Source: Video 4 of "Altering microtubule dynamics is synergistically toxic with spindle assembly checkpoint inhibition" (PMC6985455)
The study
The authors expose cultured human cells, including chromosomally stable and chromosomally unstable lines, to small-molecule drugs. They measure growth, chromosome segregation and microtubule behaviour. One of the drugs is SKI606 (bosutinib, compound #1407), an inhibitor of Src kinase.

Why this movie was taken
It is one of a set of eight live movies, from four cell lines each filmed with and without SKI606, used to track microtubule plus ends in mitosis. This one shows HCT116 cells, a diploid cancer line described as chromosomally stable, treated with SKI606 (0.5 µM in the matching figure). The cells express EB3-GFP, which labels the plus-end tips of microtubules; it is shown in greyscale, with brighter meaning more EB3-GFP signal. Single panel, 16 frames, each a maximum projection of a z-stack; the measurements themselves were made on individual z-sections. The matching untreated HCT116 cells are in a separate movie. Frame interval and scale are not given, and no clock or scale bar is visible in the first and last frames.

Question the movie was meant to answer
How do microtubule plus ends move in a mitotic HCT116 cell in the presence of SKI606, and how fast do they grow?

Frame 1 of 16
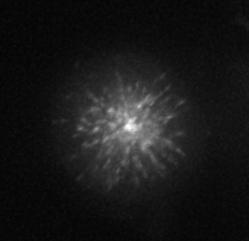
This cell is growing microtubules outward in every direction from what looks like a single organising centre. Comet-like EB3-GFP streaks radiate from one bright focus, where crowded young microtubule ends, and possibly EB3 held at the pole, merge into a single patch.

Centrosomes nucleate microtubules through γ-tubulin, anchoring their minus ends while the plus ends add GTP-tubulin and probe the cytoplasm for kinetochores and cortex. EB3 binds the GTP-like cap just behind a growing tip and leaves as the lattice matures, so each comet marks a microtubule that is growing; paused and shrinking ones stay dark. Comet displacement per unit time therefore gives the assembly rate. In other chromosomally unstable cancer cells, abnormally fast mitotic assembly has been linked to chromosome missegregation. Here the test is how plus ends behave in a stable line with Src kinase inhibited.

A normal bipolar spindle seen from the side would show two foci. This cell is probably monopolar, perhaps because kinesin-5 (Eg5) was blocked, as is often done for such measurements, though a bipolar spindle viewed end-on could look similar in projection. Many comets in the array show that SKI606 has not abolished assembly; one frame cannot give its speed.

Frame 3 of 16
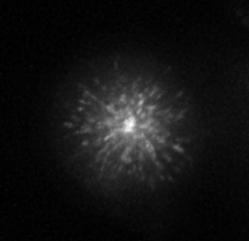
The microtubules keep growing away from the pole under SKI606, and the direction of assembly is now visible. On one flank, an EB3-GFP comet can probably be followed through successive positions further from the focus, and another near the opposite edge also advances outward, in roughly even steps. The faint outermost comets dim as they move out, which fits EB3 leaving tips that pause or switch to shrinkage near the cortex, though drifting out of focus would look the same.

The array as a whole keeps its size and density because the pole supplies new growing ends as older ones disappear. Individual plus ends therefore turn over within an aster that looks steady.

The bright focus stays single but changes between compact, ring-like and slightly elongated. Two unseparated centrosomes could produce this, which would fit a monopolar spindle, but shifting crowded comets could too. Without the frame interval and scale, the outward steps cannot become a growth rate, nor show whether SKI606 alters it.

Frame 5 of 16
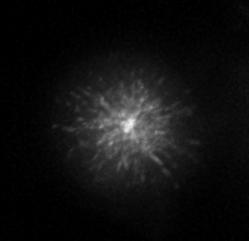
Individual microtubules keep growing without an obvious pause under SKI606. At the edge of the aster, one EB3-GFP comet can probably be followed outward in two similar steps, ending further from the pole than most others. Its tip has therefore stayed in a growing state over both intervals, as expected while GTP-tubulin adds faster than the cap hydrolyses. Because this is a projection, a microtubule tilted in depth would appear to advance more slowly than it really grows.

On the opposite flank, comets line up along one radial path, and the streak there extends outward. Several microtubules may be growing one behind another, perhaps bundled or guided along a shared track, although overlap of separate depths could produce the same file.

The pole remains a single focus, now obliquely elongated but with no sustained separation. This still favours a monopolar array without proving it. Nothing here suggests that assembly is stalling; whether SKI606 changes its speed requires the untreated cells.

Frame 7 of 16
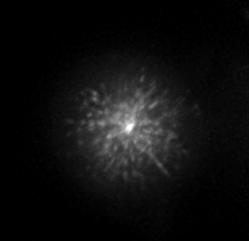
The cell keeps re-using one radial path for microtubule growth while ends elsewhere come and go. On the flank where comets lined up earlier, EB3-GFP still marks the same straight track from mid-aster outward, now as an almost continuous thin streak, though the comet furthest along it has disappeared. EB3 stays on any one stretch of lattice only briefly, so a line lasting this long probably needs fresh tips following one another, which strengthens the case for a bundle or shared guide. Weak EB3 binding along bundled lattice could also contribute.

On the opposite flank, a bright comet can probably be followed outward over two modest steps, so growth continues there too. The long, far-reaching comets beside it have faded, consistent with those ends pausing, shrinking or leaving focus.

The pole briefly resolves into two touching spots, then becomes one compact focus again. Two unseparated centrosomes would fit, supporting monopolarity, but crowded comets remain possible.

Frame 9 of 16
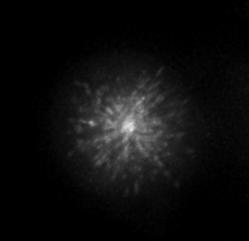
Several microtubules keep growing out of the aster, and some now seem to bend near its edge. On the flank with the re-used path, the nearly continuous EB3-GFP streak shifts outward, fades and breaks into separate comets along roughly the same line. That favours successive growing tips over EB3 held steadily on a bundled lattice, though it does not show whether those microtubules are physically linked.

On the opposite flank, a hooked EB3-GFP signal moves outward while keeping its bend. One or more tips are probably following a curved path, perhaps deflected by the cortex, chromosomes or neighbouring microtubules, although comets overlapping at different depths could mimic a hook. Long comets on another side also advance away from the pole, so under SKI606 growth remains widespread.

The pole stays single but becomes broader and dimmer by the end. Unseparated centrosomes shifting in depth, or fewer crowded young tips, would fit; spindle poles have not visibly separated.

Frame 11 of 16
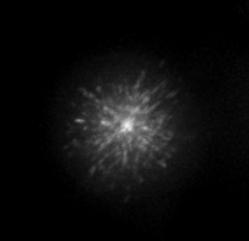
Individual plus ends keep growing at a fairly steady pace. On the same flank as the earlier hook, the brightest EB3-GFP comet moves outward in two similar steps, and another near the aster edge advances in slightly smaller ones. The difference could be real variation in assembly rate or microtubule tilt hidden by the projection. A second bright comet now sits behind the first on nearly the same radial line, so a later microtubule is probably growing in that direction.

A far-out comet on another side advances, then takes a step about half as long while its EB3-GFP signal shortens. This fits a tip slowing and losing part of its GTP-like cap near the cortex, although a tip tilting in depth would look similar.

The hook has moved out and faded, and later comets line up nearly straight on that flank. A lasting obstacle there is therefore unlikely; the hook was either a passing bend or overlapping tips. The pole briefly becomes arch-shaped, then compact and bright again, so its earlier dimming was not lasting and its centrosomes have not visibly separated.

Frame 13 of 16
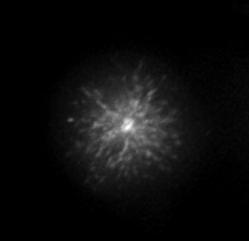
The leading plus end is still growing, but it seems to slow as it nears the edge of the aster. The bright EB3-GFP comet followed earlier advances again, then takes a step about a third shorter and shrinks from a streak to a compact spot. In other dividing epithelial cells, EB comet length scales with growth rate (PMC13322201), so this fits assembly slowing, although a microtubule tilting in depth would look similar. Its steady pace in my last note therefore did not last.

The earlier far-out comets have faded, as expected if those tips stopped growing or left focus. Another tip on the same side of the aster now grows past most others in a long step, so the edge is being resupplied.

The comet behind the leader keeps moving outward through the places the leader passed, also in shortening steps. The two could share a track or simply run side by side. Elsewhere, a curved EB3-GFP line appears beside the pole, either a bent path or aligned separate tips.

The pole breaks into several small spots, then two close, parallel ones. This fits paired, unseparated centrosomes, but crowded new tips could produce it too.

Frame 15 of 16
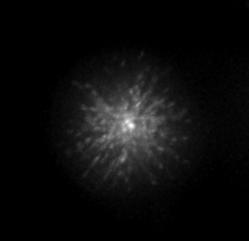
The leading plus end has probably stopped growing. Its EB3-GFP comet takes one more short step, dims sharply, then disappears, about four-fifths of the way from the pole to the visible cell margin. That supports the slowing suggested earlier, with the GTP-like cap running out, although leaving focus remains possible. It would have met the cortex there only if it was tilted. Nothing shows whether the microtubule then shrinks.

Other plus ends keep growing. The far-out tip that had passed most others goes on almost to the cell margin, with its last step shorter, and long streaks now reach outward on another side. Growth therefore seems to end microtubule by microtubule rather than across the whole aster.

The curved EB3-GFP line beside the pole thickens, then clears nearest the pole. A short, bright, hooked patch stays within its former length and creeps outward, while a fainter streak lies further out. Separate tips, one perhaps growing steeply in depth and so seeming slow, would explain this as well as one curved path; few new tips are following at that moment.

The pole changes from two close spots to one bright spot with a fainter neighbour, still without sustained separation.

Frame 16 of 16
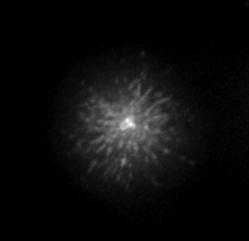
The pole is still launching new microtubules as the movie ends, so the aster keeps renewing itself under SKI606. A fresh set of short EB3-GFP comets surrounds the pole, densest on the flank where the curved line had cleared. That weakens my suggestion that few new tips were following there.

Two comets on one side probably each step outward by a similar distance, while a far-out comet on another side barely moves, as if its tip is pausing near the cortex. The hooked patch becomes a compact, nearly straight spot only slightly further out. Elsewhere, a long, gently bent streak probably reflects a long GTP-like cap or several tips in file.

The pole now shows two adjacent bright spots with a dimmer loop beside them. Unseparated centrosomes ringed by young tips would fit, and no bipolar spindle has formed in view. Plus ends grow outward and stop individually; whether SKI606 changes their speed needs calibrated comparison with untreated cells.

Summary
This mitotic HCT116 cell grows microtubules outward from one focus, probably two unseparated centrosomes, and keeps renewing them under SKI606. From other work, EB3 binds the GTP-like cap of a growing plus end and leaves as the lattice matures, so each EB3-GFP comet marks active assembly. No clock or frame interval is given, so times are frame numbers.

At frame 1, comets already radiate in every direction. Over frames 3–5, an edge tip advances in equal steps. Over frames 3–13, successive tips follow one radial path. From frame 7, a bright comet grows steadily outward; after frame 12 its steps shorten and it becomes compact, and it is gone by frame 15. Another tip almost reaches the cell margin by frame 15 and then barely moves. At frame 16, short comets surround the pole again. The number of comets and the aster's extent stay similar because new tips replace lost ones. The poles never visibly separate.

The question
The movie answers this partly. Plus ends move outward along straight or gently bent paths. Across the whole aster, the typical advance is about 6% of the pole-to-margin distance per frame, and it stays much the same from first frame to last. Apparent advance is greatest midway out and least at the margin, where individual tips also slow or disappear. SKI606 does not abolish or progressively stall assembly.

The rate in micrometres per minute cannot be obtained without the interval and scale; a similar published assay took images every 2 s (PMC7723298), but this movie does not state its own. In the one untreated HCT116 movie, tips advance by about a fifth less per frame in image units. That is not a drug effect on this evidence: it is one cell each, with scale and interval unconfirmed and tilt hidden by projection. Calibrated tracks from many cells are needed.

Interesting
1. The pole sometimes resolves into two adjacent spots (frames 6, 13 and 16), perhaps paired centrosomes in a monopolar cell. The untreated HCT116 cell also has one focus, so SKI606 need not be the cause; similar assays block Eg5 with dimethylenastron to obtain monopolar spindles (PMC7723298). Confidence in monopolarity is fairly high, but the inhibitor is inferred. Centrin labelling with three-dimensional imaging would test it.

2. Several tips in turn follow one radial path (frames 3–13), each moving outward, so the line is not static EB3 on old lattice. Bundling or guidance is a low-confidence guess, since neighbouring microtubules could align by chance. Imaging tubulin with EB3 in single z-sections, then depleting augmin or PRC1, would help separate branching, bundling and chance.

3. Several tips slow far from the pole: the bright comet shortens as it slows (frames 12–14), and two others stall near the margin (frames 10–11 and 15–16). Cortical contact may slow assembly and shrink the cap. Confidence is moderate for the slowing and low for the cause; the bright comet stopped short of the visible margin, and tilt or leaving focus could contribute. Fast volumetric tracking with a membrane marker would relate speed and comet length to cortical distance.

